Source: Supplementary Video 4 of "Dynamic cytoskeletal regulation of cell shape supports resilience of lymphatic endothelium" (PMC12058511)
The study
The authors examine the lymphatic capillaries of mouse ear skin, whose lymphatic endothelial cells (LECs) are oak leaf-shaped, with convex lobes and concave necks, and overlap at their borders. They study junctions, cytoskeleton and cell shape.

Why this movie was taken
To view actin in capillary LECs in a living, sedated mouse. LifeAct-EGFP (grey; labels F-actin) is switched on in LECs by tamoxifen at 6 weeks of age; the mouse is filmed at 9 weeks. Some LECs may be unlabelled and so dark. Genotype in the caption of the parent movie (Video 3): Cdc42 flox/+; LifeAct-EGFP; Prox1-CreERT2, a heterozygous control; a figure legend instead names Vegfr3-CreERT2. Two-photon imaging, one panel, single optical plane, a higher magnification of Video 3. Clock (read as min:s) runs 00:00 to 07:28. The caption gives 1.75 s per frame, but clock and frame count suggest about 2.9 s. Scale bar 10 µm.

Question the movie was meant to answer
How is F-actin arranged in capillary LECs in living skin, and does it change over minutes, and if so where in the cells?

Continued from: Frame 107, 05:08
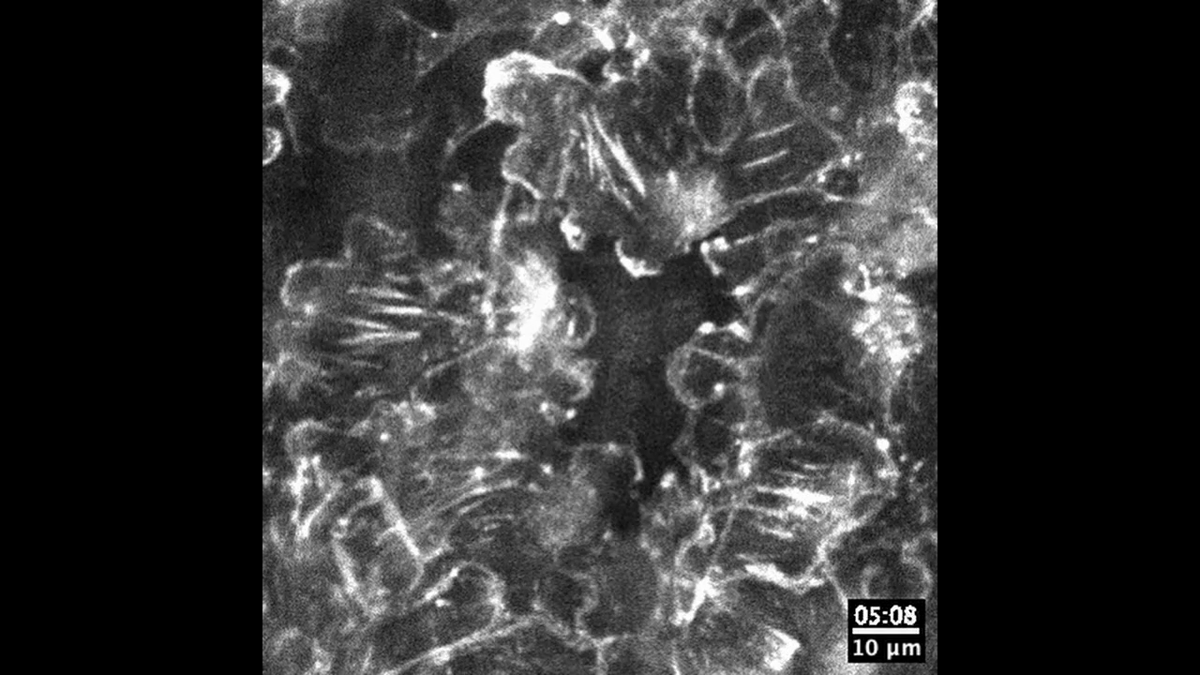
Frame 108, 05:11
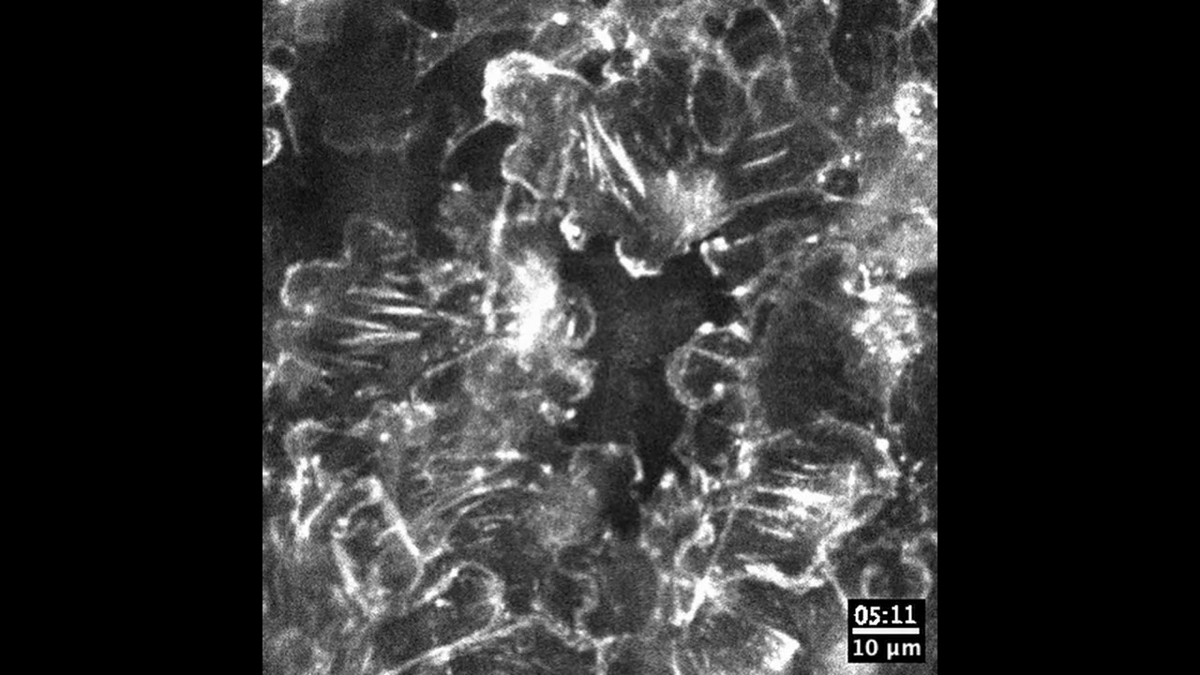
The LECs do not visibly change over these three seconds, about one frame. The large lobe beside the dark centre keeps its parallel bundles, compact far spot and thick lower border. Its upper band still has a gap between the strand from the neck tuft and the far arc, so the fading seen just before was not a one-frame flicker. The small lobe nearby also keeps its ring, cross-fibre and bright spots, so the newly resolved plane seems to be holding.

Lobe borders and bundle ends do not shift together or separately, giving no sign of a contraction, a ruffle or a tissue jolt in this interval. The bundles are probably held under steady tension between fixed attachments, but unchanged LifeAct signal shows only that the amount and position of F-actin are constant, and cannot measure tension or subunit exchange within the filaments.

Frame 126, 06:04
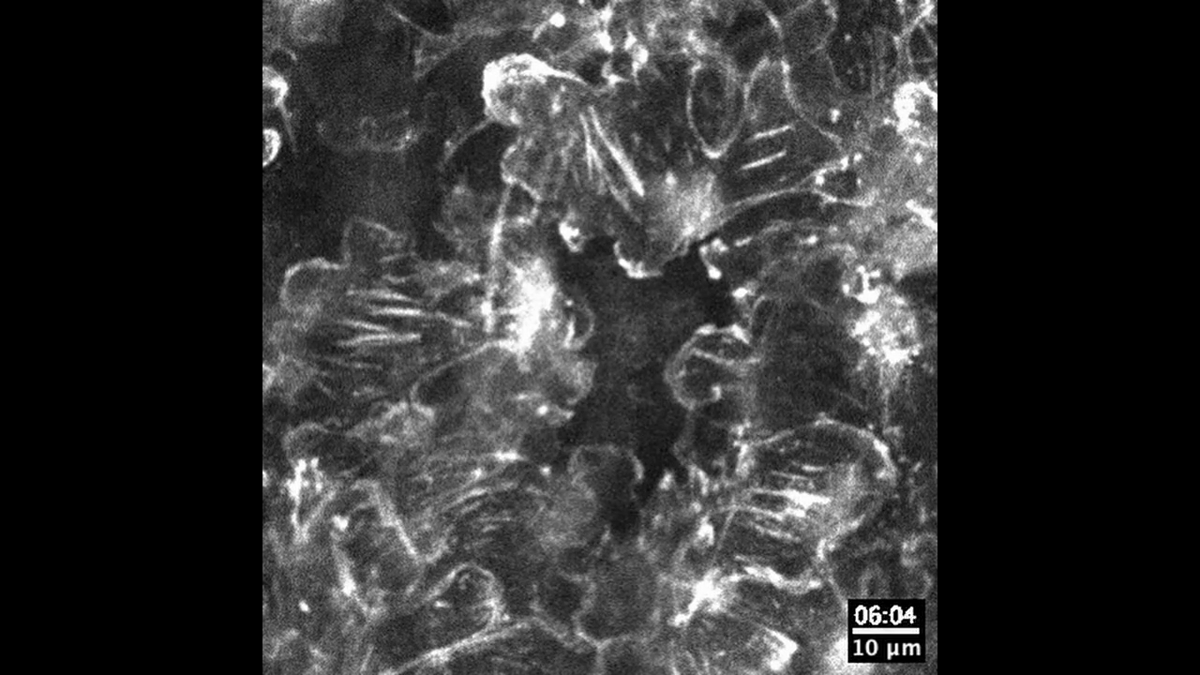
The LECs hold their lobed outlines and anchored bundles for almost another minute, while actin at one junction of fibres builds up. Where the large lobe's lower border meets a straight fibre and neighbouring borders, the star-shaped focus thickens and spreads as most of the field dims, its bright area growing by about a third. The cell may be recruiting actin to a site where several borders and fibres pull together, although brighter material rising into the plane is possible and LifeAct cannot identify a junction.

Elsewhere, thinner actin is lost. Across the dark centre, a cluster of puncta at the end of a hooked border fades over about half a minute, leaving a diffuse, faintly fibrous patch, as if short-lived foci dispersed. Nearby, a straight, thick border softens and dims and its branch at the corner fades, yet the curved bundles beside it stay in place. At the gap-facing tip of the narrow lobe, the hooked limb gathers its actin into a compact focus at its end.

The large lobe's upper band gradually becomes nearly continuous again as its compact far spot weakens. The band's loss and return without border movement favour focus over repeated assembly. Oval lobes and long borders on the opposite side of the capillary sharpen as the straight border blurs, again consistent with tilt. The puncta could also have left the plane, but their neighbouring hooked border remains visible, so local turnover is plausible.

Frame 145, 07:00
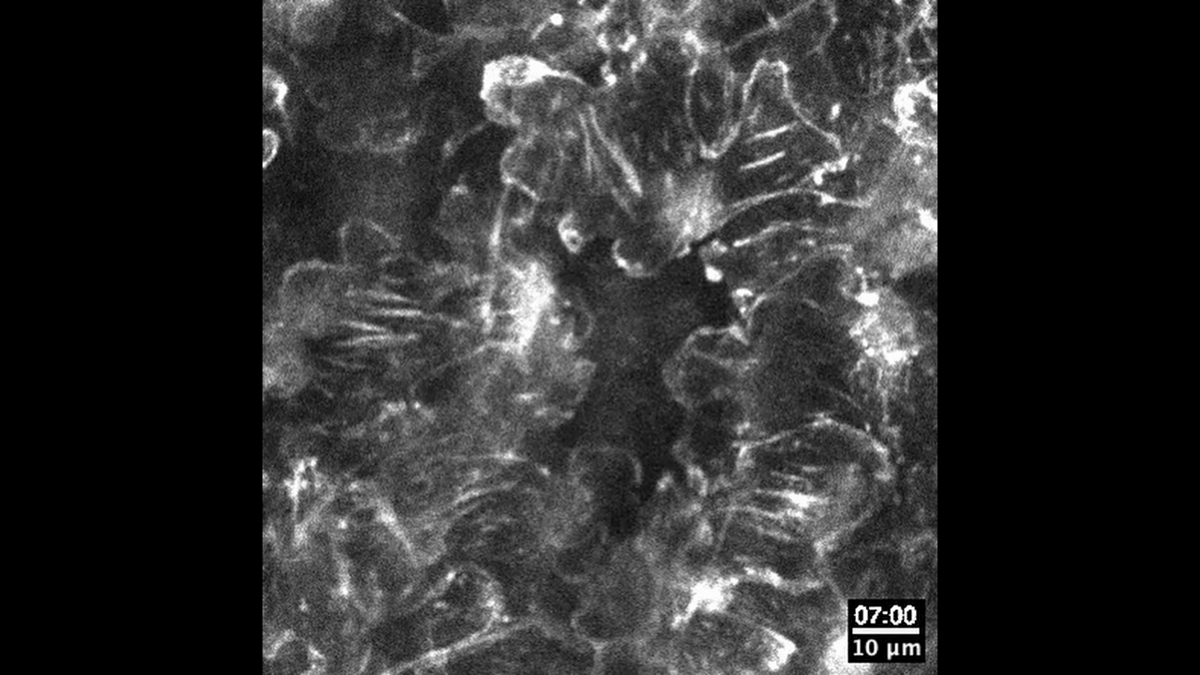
The LECs keep their lobed outlines and anchored bundles for another minute while a different set of thin borders comes into view. The short parallel bars under the loop-shaped border, the bundles above the dark centre and those in the large lobe all hold position, though the bundles dim.

Two actin foci strengthen relative to the fading field. The star-shaped focus at the base of the large lobe spreads further, from about 24 to 29 µm² of bright signal with its adjoining strands. At the gap-facing tip of the narrow lobe, the compact focus grows while the limb behind it thins, as if actin were being moved or reassembled at the limb's end. The bright arc on the adjacent lobe shortens meanwhile, so neighbouring edges do not all follow one trend.

The dark-looking lobe regains a continuous cortical line across its top, while the tuft at its far end, again spiky at 06:04, gives way to a compact spot and a faint loop. Because this repeats the arrangement seen near 05:00, I now think my earlier account of that tuft reshaping is less secure: different depths of overlapping edges could produce both views.

The loop-shaped border sharpens into a closed peak, the triangular ring at the branched junction becomes a beaded line, and the rounded small lobe loses its bright inner hook. Slow tilt explains this wider pattern.

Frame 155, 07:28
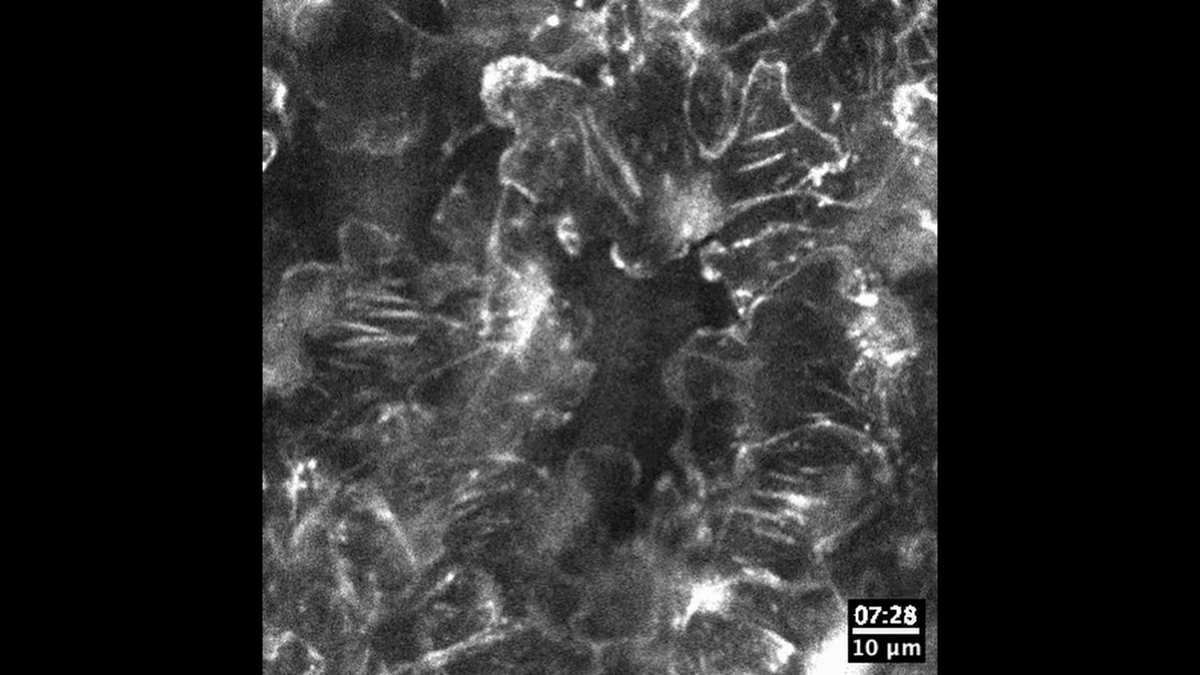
The LECs end the movie with their lobed outlines and the positions of their main bundles intact, so the bundles look stable over about seven minutes even though their signal has dimmed. In the large lobe, the parallel fibres keep their places and the upper band stays nearly continuous, while cortical signal at the far shoulder gradually weakens without the border withdrawing.

The star-shaped focus at the lobe's base remains the strongest local gain, still slightly brighter and wider than at 07:00. A featureless bright mass also strengthens beyond it, past the lower lobes; it could be another cell or a deeper structure rising into the plane, so the focus cannot be called new actin with certainty.

At the tip of the narrow lobe facing the central gap, compact bright actin gives way over the last several seconds to a thin, curved outline. The tip could be spreading concentrated actin into a cortical rim, but it does not advance further. Nearby, a curved border beyond the branched junction becomes traceable farther outward, and a straight fibre across the gap sharpens as rounded borders below the gap fade, again suggesting tilt.

Thin edges and small foci therefore remain the best candidates for turnover over minutes, but a single optical plane cannot fully separate that remodelling from changing depth.

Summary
Lymphatic capillary LECs form a thin wall that must keep its interlocking lobes yet yield to fluid and tissue strain. In this control mouse, LifeAct-EGFP shows F-actin as cortical lines along lobes and necks, parallel bundles inside lobes, and fringed patches and foci near some edges. From 00:00 to 07:28 the outlines and main bundles persist, moving only with a slow drift of about 2 µm. Bundles like these are probably anchored at their ends and under tension.

The clearest edge event comes early. A hook-shaped tuft facing the dark centre extends a limb by about 2 µm between 00:00 and 01:10, keeps it, and from about 05:30 gathers a bright focus at its end. Much else reflects depth. The image changes plane within seconds just after 04:59, when the large lobe's upper band breaks and small rounded borders return, so I withdraw my early reading that the band was cortical reinforcement. The brightening from 03:30 to 04:10 is shared by the dark centre and, in the wider parent movie, by tissue outside the vessel, so it does not report actin assembly.

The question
The movie answers this partly. The arrangement is clear: cortical F-actin follows lobes and necks, and stress fibre-like bundles cross lobes, clearest at 00:00 and 05:11. The bundles keep their positions over seven minutes, although LifeAct cannot exclude subunit exchange. Actin does change over minutes at some lobe edges, most convincingly in the hooked limb, which keeps its length through the plane change. This fits the parent movie's caption, which reports ruffling at lobe edges, most notably beside unlabelled LECs; here I see one slow extension rather than repeated ruffles. The tuft beside the fringed patch (04:45) and small foci are weaker candidates. The 05:11 view resembles 00:00 only in part, so the two cannot be treated as one plane. Without depth information or a junction marker, changes cannot be assigned to flaps or buttons.

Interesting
First, the limb advances at roughly 2 µm per minute and then stops. It may be a small lamellipodium extending under or over the unlabelled neighbour. In cultured blood endothelium, Arp2/3-driven junctional lamellipodia overlap the neighbour and form new VE-cadherin contacts (PMC5738342). Confidence that the limb extends is moderate to high; confidence in that mechanism is low. Fast z-stacks with VE-cadherin labelling and Arp2/3 inhibition would test it.

Second, a star-shaped focus where several fibres and borders meet appears strengthened at the plane change and keeps growing until 07:28 (about 18 to 30 µm²) while the field dims. It could be actin recruited to a tension point, but a bright mass appears nearby over the same period, so confidence is low. The rounded protrusion above the dark centre also gains F-actin relative to the field by 03:31 and mostly keeps it after the plane change; confidence that this is assembly is low to moderate. Volume imaging normalised to a membrane marker would test both.

Third, the bundles above the dark centre brighten and fade together with the small rounded borders, while the loop-shaped border and the large lobe's upper band do the reverse. Bundles and some borders may therefore lie at different levels of the wall, perhaps with bundles on the matrix-facing side. Confidence is low to moderate. Super-resolution stacks with vinculin staining would locate them, and laser cutting would test for tension.

